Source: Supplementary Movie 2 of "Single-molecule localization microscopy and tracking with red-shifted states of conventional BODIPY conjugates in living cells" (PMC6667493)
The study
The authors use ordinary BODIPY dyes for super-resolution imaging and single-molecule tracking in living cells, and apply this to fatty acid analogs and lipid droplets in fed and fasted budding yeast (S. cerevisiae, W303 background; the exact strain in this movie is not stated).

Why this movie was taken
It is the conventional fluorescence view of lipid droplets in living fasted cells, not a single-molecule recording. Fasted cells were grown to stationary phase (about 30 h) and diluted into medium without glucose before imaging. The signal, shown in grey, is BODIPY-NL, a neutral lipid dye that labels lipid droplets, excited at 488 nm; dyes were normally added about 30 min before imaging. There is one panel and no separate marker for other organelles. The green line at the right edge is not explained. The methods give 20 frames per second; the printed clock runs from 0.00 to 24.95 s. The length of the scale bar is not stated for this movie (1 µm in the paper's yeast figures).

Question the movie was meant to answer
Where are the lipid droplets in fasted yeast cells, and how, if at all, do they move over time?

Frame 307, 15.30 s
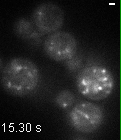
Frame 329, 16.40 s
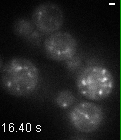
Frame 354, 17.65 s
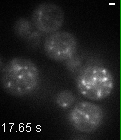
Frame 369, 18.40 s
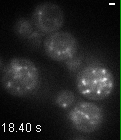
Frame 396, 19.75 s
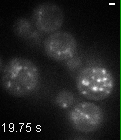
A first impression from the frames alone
A separable droplet pair becomes one brighter focus and stays so for about 9.7 s. Seen: two dim foci are separable in most views from about 3.6 to 14.6 s. By 15.30 s there is one compact, brighter focus, and it persists to the end. Earlier single-focus views, at 0.00 s and near 5.7 s, did not last. Established: lipid droplet fusion in yeast is thought to be rare, and close apposition below the resolution limit is common. Inference: this could be fusion, lasting adhesion, stacking in depth, or one droplet coming into focus over another. It stands out because almost every other contact in the movie reverses within about a second. The 0.00 s view also looked single and bright, so an older, slowly reversible arrangement is possible.

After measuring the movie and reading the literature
Two yeast fat droplets meet and stay together
In one starved yeast cell, two fat droplets that had been drifting apart and together came together about 15 seconds in and stayed as one bright spot holding both droplets' light for the last 10 seconds; whether they docked, overlapped in depth or fused cannot be settled from this movie.

The deciding tests cannot be run here: there is no z-stack, no vacuole or coat marker, and the movie ends at 24.95 s. What follows rests on one event in one droplet pair in one cell.

The small cell holds two visible droplet foci near its edge. One stays still; the other slides beside it, up to about 4 pixels away (0.7 µm; the scale is confirmed by Suppl. Fig. 4c, which shows this same field rotated with a 1 µm bar). Near 15 s the mobile focus joins the still one. Width along the pair axis falls from about 1.9 to 1.4 pixels in about half a second and stays low for the remaining 9.7 s. Three earlier close approaches lasted 2.25 s or less and all three reopened; the fourth did not. A simple autoregressive model of the earlier motion never produced so long a contact (0 of 20,000 runs).

This is not an imaging fault. The field does not drift, no frames repeat, and three fixed foci keep their width at the step. The droplet did not simply leave: the separated foci sum to 962 units and the merged spot holds 1033-1056, and the difference image shows nearly matched loss and gain, with a small excess.

Whether the droplets docked or fused is less clear. For two bodies: the merged spot is wider along the pair axis than two perfectly overlaid components would be (1.41 against 1.19 pixels), and it slowly stretches along that axis in frames 415-475. Against: from 305 to 414 one round spot fits about as well, single foci elsewhere have similar widths, and two of four control foci change width by as much (8.3% and 10.3% against 7.5%). The still droplet also became narrower vertically, unexplained. I put lasting side-by-side association at about 55%, overlap in depth at 24%, and fusion at 15%. What holds the pair together is untested.

Two of the first reader's details change. The 5.7 s view is still double, and the opening view is wider than the late one.

The paper calls fasted droplets tethered or fast-diffusing and uses this field only for colocalisation; I found no pair events. The other movie cannot test repetition. The nearest work shows alternating and stable droplet associations in human cells (PMC5380971). Juxtaposed droplets mimicking fusion are a known pitfall (PMC3009727), and fusion was not seen in wild-type yeast (PMC3145623). What remains is one well-timed yeast example of a known kind of behaviour.

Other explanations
1. Overlap partly in depth, held close without adhesion, about 24%. For: single plane, left y-width changed, signal gain of 7-10%. Against: 9.7 s of close holding after a history of about 1 s fluctuations.
2. Fusion, about 15%. For: persistence, near-conserved light, spot as round as many single foci for frames 305-414. Against: later stretch along x (weak, since controls also vary); a near-similar opening arrangement reopened; no fusion seen in wild-type yeast (PMC3145623). The 100 s core merging in mammalian cells (PMC3009727) is weak evidence because yeast droplets are smaller. Not excluded.
3. One droplet leaves while the other brightens, about 4%. Against: continuous approach in the kymograph, gain and loss nearly balance.
4. Focus shift, drift or display artefact, about 2%. Against: fixed foci unchanged at the step.

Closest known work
Nearest: PMC5380971 (opened, passages): droplets in human U2OS cells make alternating and stable associations, dissociate and reassociate. Same: reversible and lasting droplet pairs. Differs: human cells, 2 s interval, acto-myosin.
PMC3009727 (opened): many apparent fusions are juxtaposed droplets; requires x-y and x-z continuity plus persistence. This movie cannot meet those criteria.
PMC3145623 (opened): fusion in supersized-droplet mutants (about 10 of 200 adjacent pairs, 0.5 s interval), none ever in wild-type yeast. Log phase, Nile red.
PMC4571102 (opened): fixed micrographs of ypt7 yeast with 'frozen' fusion.
PMC11062380 (opened): droplets dock to and enter yeast vacuoles in starvation; no pair dynamics in passages read.
Left as new: one 50 ms-resolution example of two droplets passing from reversible to lasting contact in a starved yeast cell.

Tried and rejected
Single circular fits hit the width bound on the separated pair and free two-spot fits swapped components after the step, with post/pre sums of 1.18-1.22 depending on assumed PSF; replaced by ellipse fits and a difference image. Controls left_low and lower_top had unstable fits. One-versus-two-spot classification of frames 305-414 was inconclusive. The late re-stretching as proof of two bodies was downgraded after control foci showed similar relative changes; my first-draft p value (MWU 1.7e-15) ignored autocorrelation and window choice. Drift, focus, bleaching, repeated frames and clipping rejected as causes.

